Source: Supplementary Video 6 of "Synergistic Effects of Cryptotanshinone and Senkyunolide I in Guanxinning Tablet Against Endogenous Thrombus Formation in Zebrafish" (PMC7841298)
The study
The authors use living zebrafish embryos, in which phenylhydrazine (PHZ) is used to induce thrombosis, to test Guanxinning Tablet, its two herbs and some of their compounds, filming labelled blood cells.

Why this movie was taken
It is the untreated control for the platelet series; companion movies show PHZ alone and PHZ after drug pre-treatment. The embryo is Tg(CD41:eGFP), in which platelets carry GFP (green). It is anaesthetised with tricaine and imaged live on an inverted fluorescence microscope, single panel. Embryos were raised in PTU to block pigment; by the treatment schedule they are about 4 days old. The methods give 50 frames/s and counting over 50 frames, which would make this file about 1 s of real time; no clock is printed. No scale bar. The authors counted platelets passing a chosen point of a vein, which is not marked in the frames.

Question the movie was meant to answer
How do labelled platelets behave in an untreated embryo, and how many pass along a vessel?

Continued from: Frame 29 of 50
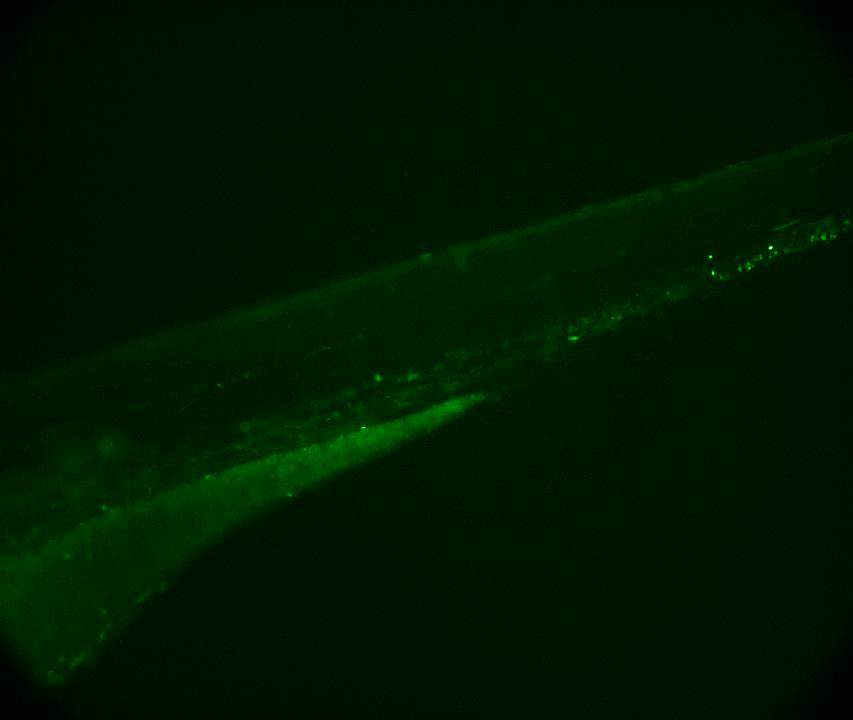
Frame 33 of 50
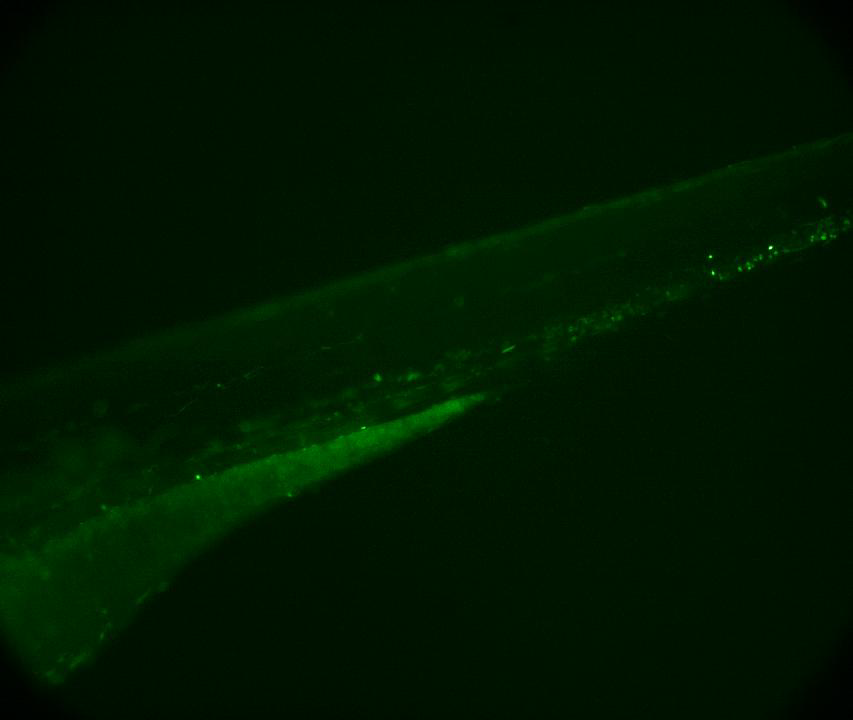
The arterial beat has crested and is ebbing, and the bright thrombocyte probably leaves the aorta through a side branch. It takes one long tailward step, a much shorter one, then turns dorsally and slightly headward as a small spot that stretches out again in the last frame. This resembles the two earlier branch entries, now far down the tail, and argues against adhesion.

Above the anterior yolk extension, a hazy thrombocyte that had been parked at the level of the aorta since about frame 14, nearly three beats, is released at this upstroke and climbs dorsally. Pauses at branch mouths can therefore be long and still resolve.

The hazy cell beneath the dorsal margin descends in shrinking steps, strengthening the intersegmental vein reading and suggesting some pulse reaches it. The second climber follows, drifting tailward along the margin towards the same descending path at a fairly even pace.

The caudal vein thrombocyte emerges from the haematopoietic band as a distinct streak, still moving headward, so its earlier brightening was not lodging. On the dorsal edge of the yolk extension, another cell creeps headward, nearly stops and sharpens; adhesion cannot be judged yet. No aggregate forms.

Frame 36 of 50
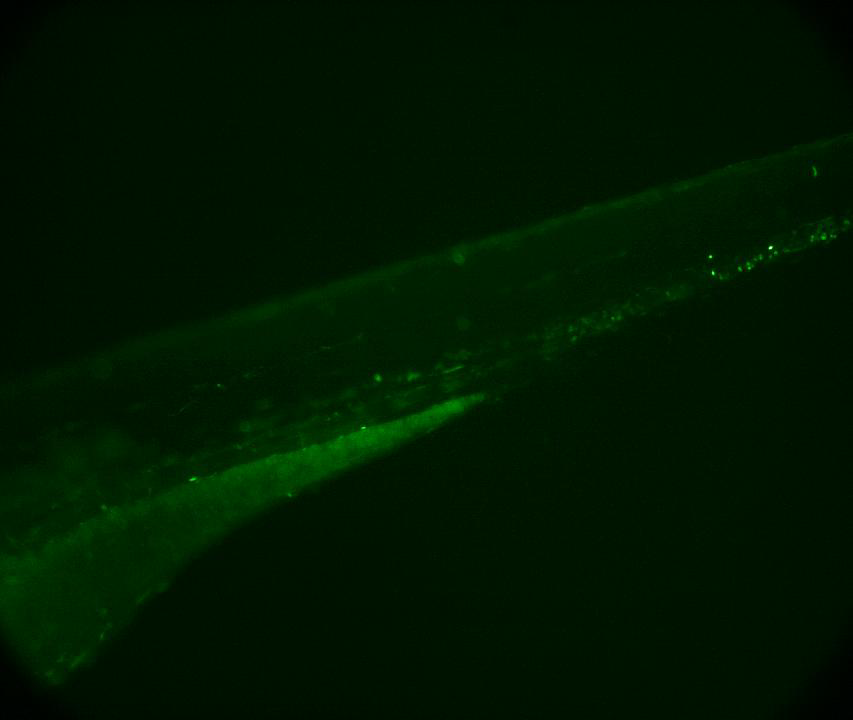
The arterial pulse is near its next crest and the veins keep draining. No bright thrombocyte is left in the dorsal lane, but a hazy one above the yolk extension takes long tailward steps that shorten only slightly. The cell that left the aorta far down the tail climbs on, first dorsally and headward, then almost straight dorsally in two steps half as long. Because the aorta is still moving fast, resistance in a narrow branch explains this slowing better than a trough. Its continued climb strengthens the intersegmental artery reading, and the hazy climber released above the anterior yolk extension also reaches the dorsal margin.

The caudal vein thrombocyte passes just dorsal to the yolk extension tip in gently lengthening headward steps, probably entering the posterior cardinal vein, where merging tributaries could raise its speed.

The compact cell on the yolk extension's dorsal edge barely moves, then slips headward as a short streak, so it had not adhered.

The hazy intersegmental cell sinks farther ventrally. Above it, the second climber stops drifting along the margin, brightens and edges ventrally into the same path, so two thrombocytes in turn use one probable vein. No aggregate forms.

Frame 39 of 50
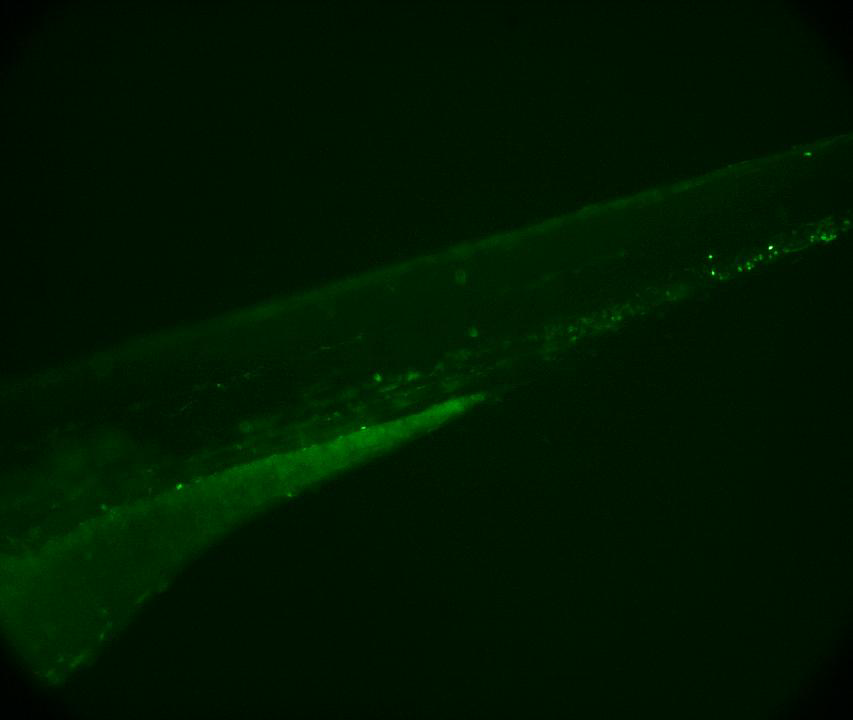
The arterial pulse falls into a trough and begins to rise again: the hazy thrombocyte in the aorta above the yolk extension takes two short tailward steps, then one about twice as long. The bright thrombocyte in the probable intersegmental artery reaches the dorsal margin, its later steps about half the first. It rounds up, then stretches along the body axis, probably turning headward into the dorsal longitudinal vessel. The cell on the yolk extension's dorsal edge shortens its headward steps to a similar degree. Slowing in such distant cells favours falling pressure over local adhesion.

Two hazy cells now descend one behind the other, strengthening the intersegmental vein reading. The leading cell slows and brightens as it nears the axial vessels, perhaps coming into focus; the follower sinks in nearly equal steps, so pulse alone does not explain the difference.

The venous thrombocyte runs headward into a stationary labelled cell dorsal to the yolk extension. Their merged signal brightens, then dims as a streak emerges headward at the expected pace, so it passed without catching. Far down the tail, another thrombocyte enters along the ventral edge of the haematopoietic band. No aggregate forms.

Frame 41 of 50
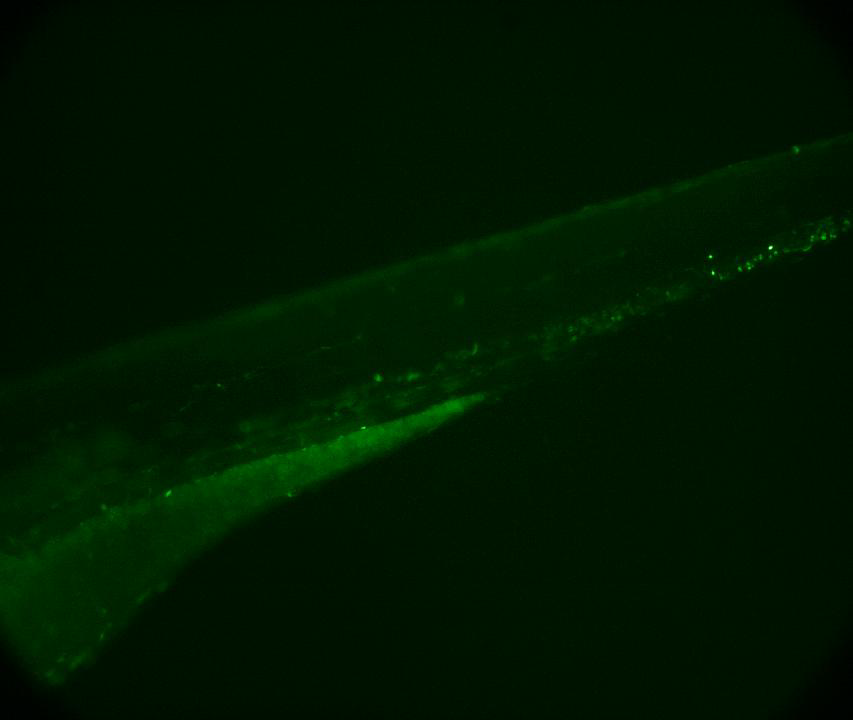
Blood from the trunk muscle is rejoining the main venous return. The leading hazy cell sinks ventrally with a longer second step, then stretches into a curved streak whose lower end bends headward among the axial vessels. This supports an intersegmental vein emptying into the venous trunk near the yolk extension tip, although overlap with other flowing cells could add to the hook. Its earlier slowing was therefore not adhesion. The follower descends in nearly equal steps while dimming.

In the aorta the upstroke continues: the hazy thrombocyte above the yolk extension takes a still longer tailward step before it fades. The small vessels do not show it clearly. The cell on the yolk extension's dorsal edge takes two nearly equal headward steps. The thrombocyte at the dorsal margin first moves headward, supporting the dorsal longitudinal vessel, then rounds up and edges dorsally in a smaller step. It may be following a bend in the vessel or pausing, and so brief a slowing is not evidence of adhesion.

The new tail thrombocyte threads headward past lodged cells, which stay put, and no aggregate forms.

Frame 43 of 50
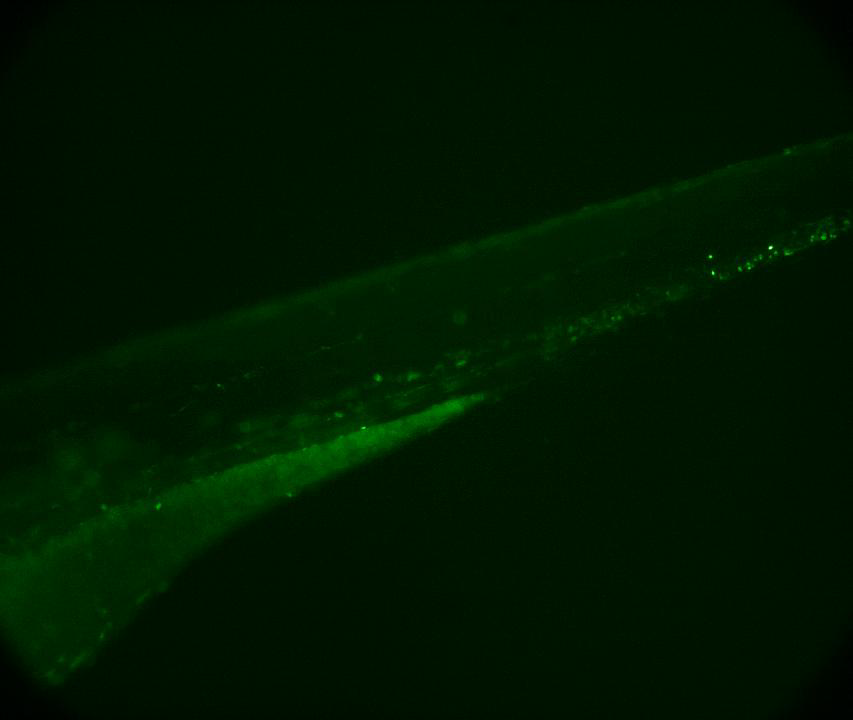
Trunk blood completes its return to the axial veins. The leading cell, hooked before, rounds up, slides ventrally and headward in two similar steps, then stretches along the body axis just dorsal to the yolk extension tip. Because the hook becomes one compact cell following the same course, overlap with other cells is now a weaker explanation, and an intersegmental vein emptying into the venous trunk a stronger one. The hazy follower keeps descending, its second step a little shorter.

The thrombocyte at the dorsal margin moves headward again in small, nearly equal steps. Its earlier dorsal shift was therefore a brief pause or a bend, and the dorsal longitudinal vessel still fits.

The cell on the yolk extension's dorsal edge now heads ventrally as well as headward, onto its flank, suggesting a small gut vessel such as a subintestinal one. It shortens and slows slightly, which may reflect the ebbing beat. A bright spot appears dorsal to the yolk extension, but I cannot trace its source. Lodged cells stay put, and no aggregate forms.

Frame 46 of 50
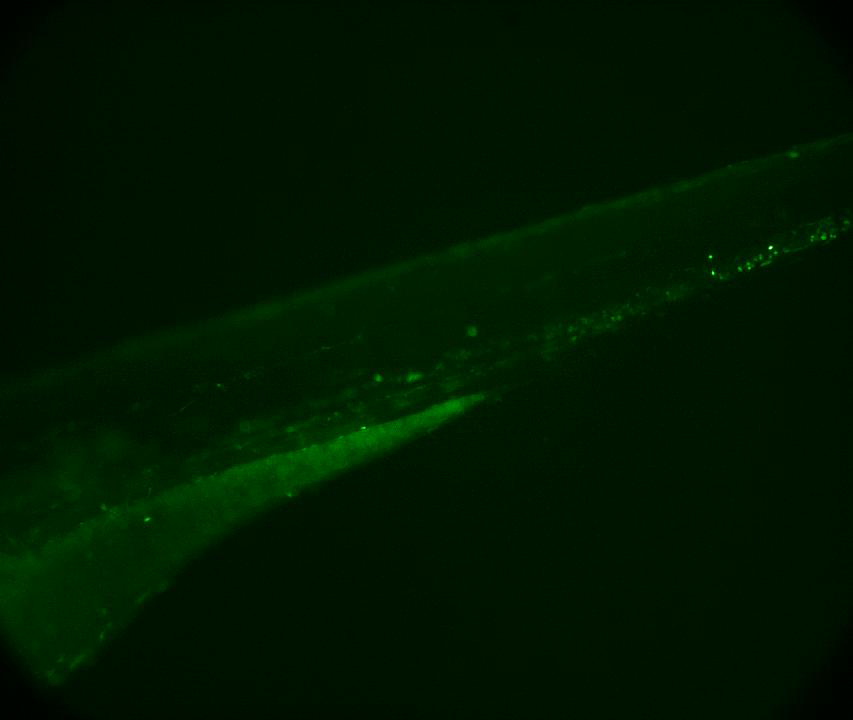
Venous return carries on without catching on the lodged cells. The thrombocyte delivered from the trunk runs headward just dorsal to the yolk extension tip, stretches into a streak, then merges with a stationary CD41:GFP-labelled cell that brightens as it arrives. This repeats the earlier overlap and probably reflects passing at another depth; until it emerges headward, brief contact cannot be excluded. Far down the tail, the other venous thrombocyte slows among lodged cells, then speeds up again.

The second cell in the probable intersegmental vein descends in fairly even steps, drifting slightly tailward as it becomes brighter and more compact, probably because it is nearing the focal plane. The cell on the yolk extension's flank also moves ventrally and headward in nearly equal steps, supporting a small gut vessel. Neither shows a clear pulse.

The thrombocyte at the dorsal margin stays almost still for two steps, then shifts slightly tailward and ventrally as a larger signal. Only one cell is present throughout, so it is probably the same one turning back, either in reversed flow or by crossing into the paired dorsal longitudinal vessel. The spot dorsal to the yolk extension streaks headward, dims, and reappears farther along as a compact cell. No aggregate forms.

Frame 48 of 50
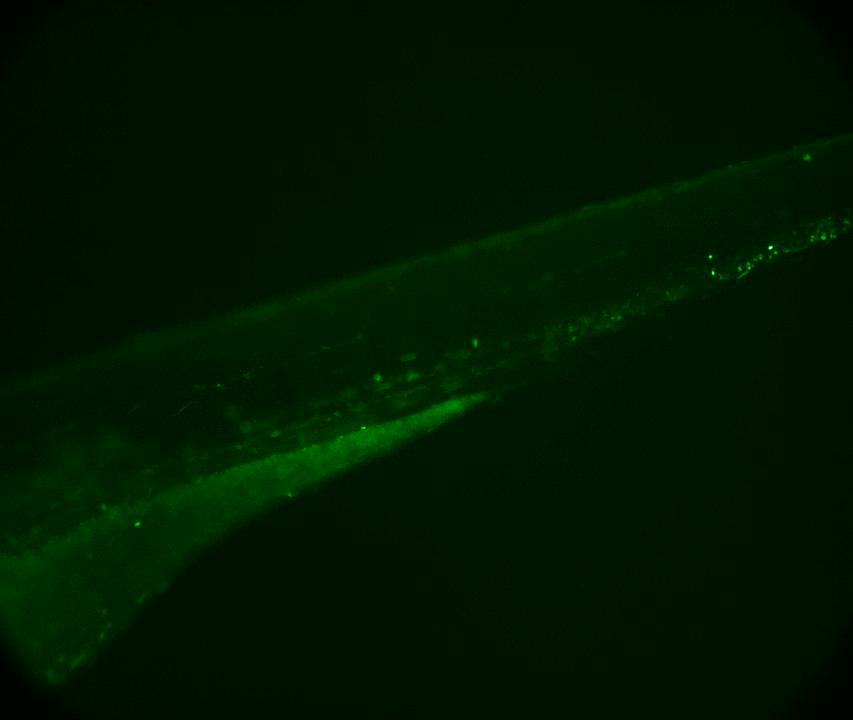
Blood keeps draining from the trunk muscle, and the thrombocyte that merged with a lodged cell just dorsal to the yolk extension tip did not stick. The merged CD41:GFP signal splits, with a second lobe headward of the lodged cell, then falls back to about the lodged cell's own dimmer glow as a faint streak lies farther headward, so the flowing cell has most simply passed. A hazy cell appears slightly dorsal to this spot, but its source and direction are unclear.

The follower in the probable intersegmental vein sinks a little faster on its second step, growing sharper and stretched dorsoventrally as it nears the axial vessels. The cell on the yolk extension's flank keeps its even ventral and headward pace, while the compact spot dorsal to the yolk extension creeps headward in short steps.

At the dorsal margin, the thrombocyte that had stopped moves tailward twice more and edges beneath the margin. This sustained course looks more like a turn into a second vessel than a brief reversal. The streak beneath the lodged cells down the tail is the venous thrombocyte that slowed among them, now clear of them in the caudal vein. No aggregate forms.

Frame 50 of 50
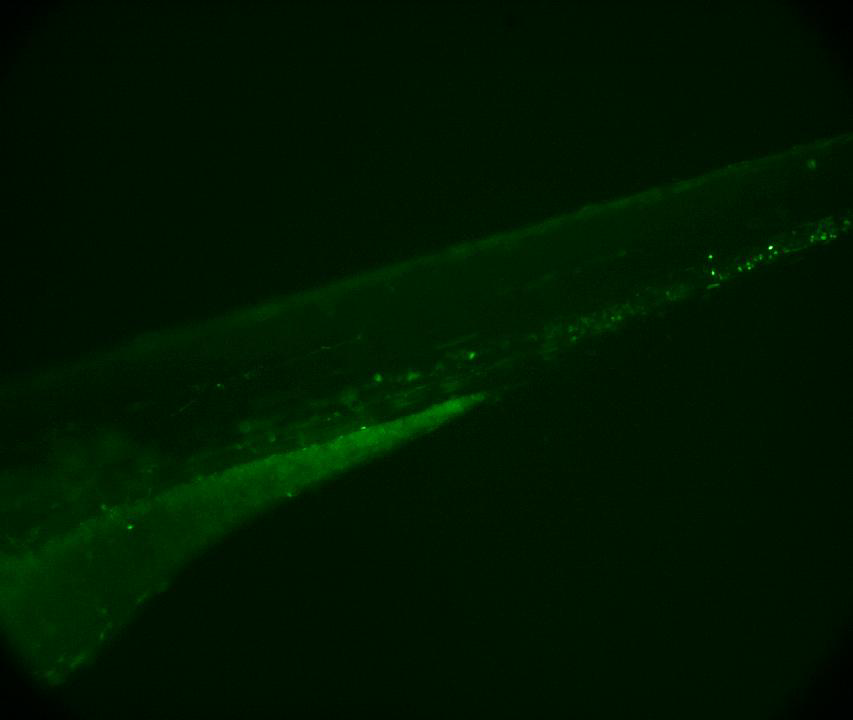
A new arterial pulse is probably starting while thrombocytes keep draining through the veins. The hazy cell dorsal to the yolk extension tip, whose direction was unclear, takes a short tailward step and is then most simply matched to a faint streak about twice as far along, so it belongs in the aorta and not the venous return. This upstroke fits the same beat of five to six frames seen from the start.

Down the tail, the venous thrombocyte slides headward in nearly equal steps beneath the lodged pair. The intersegmental follower descends and begins bending headward near the axial vessels, like its predecessor. The dorsal-margin cell sinks and blurs, nearly along the line it climbed, perhaps in a descending vein on the other side of the body. The cell on the yolk extension's flank still creeps ventrally and headward. The compact spot dorsal to the yolk extension slows to a near standstill; the movie ends before it can show whether it moves on.

Over the movie, the traceable thrombocytes travel singly, every earlier pause I could follow resolves, lodged cells do not block passage and no aggregate forms. With few cells crossing any one point, a single 50-frame count would be small and sensitive to chance.

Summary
The heart drives thrombocytes tailward in the dorsal aorta. Some enter intersegmental arteries and the dorsal longitudinal vessel, and blood returns through intersegmental veins to the caudal and posterior cardinal veins. I inferred these vessels from cell paths, since only CD41:GFP cells are visible. Thrombocytes travel singly. Aortic cells surge and slow about every 5.5 frames (troughs near frames 4–5, 11, 16, 22, 27, 38 and 49), while venous cells move headward with a much weaker pulse. One cell can be followed round almost a whole trunk circuit: it pauses at a branch at 3–5, climbs to the dorsal margin by 10, runs headward, halts there at 20–27, sinks from 28 and joins the venous trunk by 43, about seven beats in all. A second parks at a branch at 10–17, climbs by 24–25, runs tailward along the margin, and descends the same probable vein from 35. A third leaves the aorta far down the tail near 32, and at 43–46 turns back at the margin. A hazy fourth is parked from about 14 and climbs from 30. Many cells along the haematopoietic band stayed put while others passed.

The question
Partly answered. In this untreated embryo, thrombocytes circulate as single cells, pass lodged cells without catching, and form no aggregate. All the pauses I could follow resolve except one cell above the yolk extension, nearly still when the movie ends. The count is not settled, because the authors' point is unmarked and the number depends on it. About two labelled cells cross the caudal vein beneath the stationary pair down the tail (frames 16 and 50), and two just behind the yolk extension tip (10 and 29). About four pass above the yolk extension tip, where the intersegmental vein has added cells (16, 21, 37 and 45). These are minimums, and stationary cells must be excluded. In the PHZ companion movie I found about one moving cell at a time, against about six here, but these are single embryos with different exposure and focus, so this is only suggestive.

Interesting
First, a beat of 5.5 frames implies about 9 beats/s at 50 frames/s, against about 3.5 reported at 4 days (PMC9251365). In the untreated red-cell companion the heart itself brightens about every 2.7 frames, which would be 18 beats/s. These files therefore probably do not sample at 50 frames/s. At 2–3.5 beats/s this one ran at roughly 11–19 frames/s and lasts about 2.6–4.5 s. I am confident of the mismatch, less of its cause, and counts per second would change. Raw timestamps would test it.

Second, aortic steps vary about threefold within a beat. One well-followed venous cell also varies, by up to about one and a half times, but with only about a quarter of the aortic rhythm's relative strength and a lag of about one frame. Vessel compliance and small-vessel resistance probably damp the pulse. Confidence is moderate: a second venous cell shows no clear rhythm. Tracking red cells with labelled vessel walls would test it.

Third, normal thrombocytes can halt for one to three beats at the mouths of intersegmental arteries, even through an upstroke, and then climb on. Still flow at the branch, a tight opening or brief weak adhesion could each explain this. Labelled endothelium and integrin blockade would separate them. A short movie of a treated embryo could mistake such a halt for thrombosis.

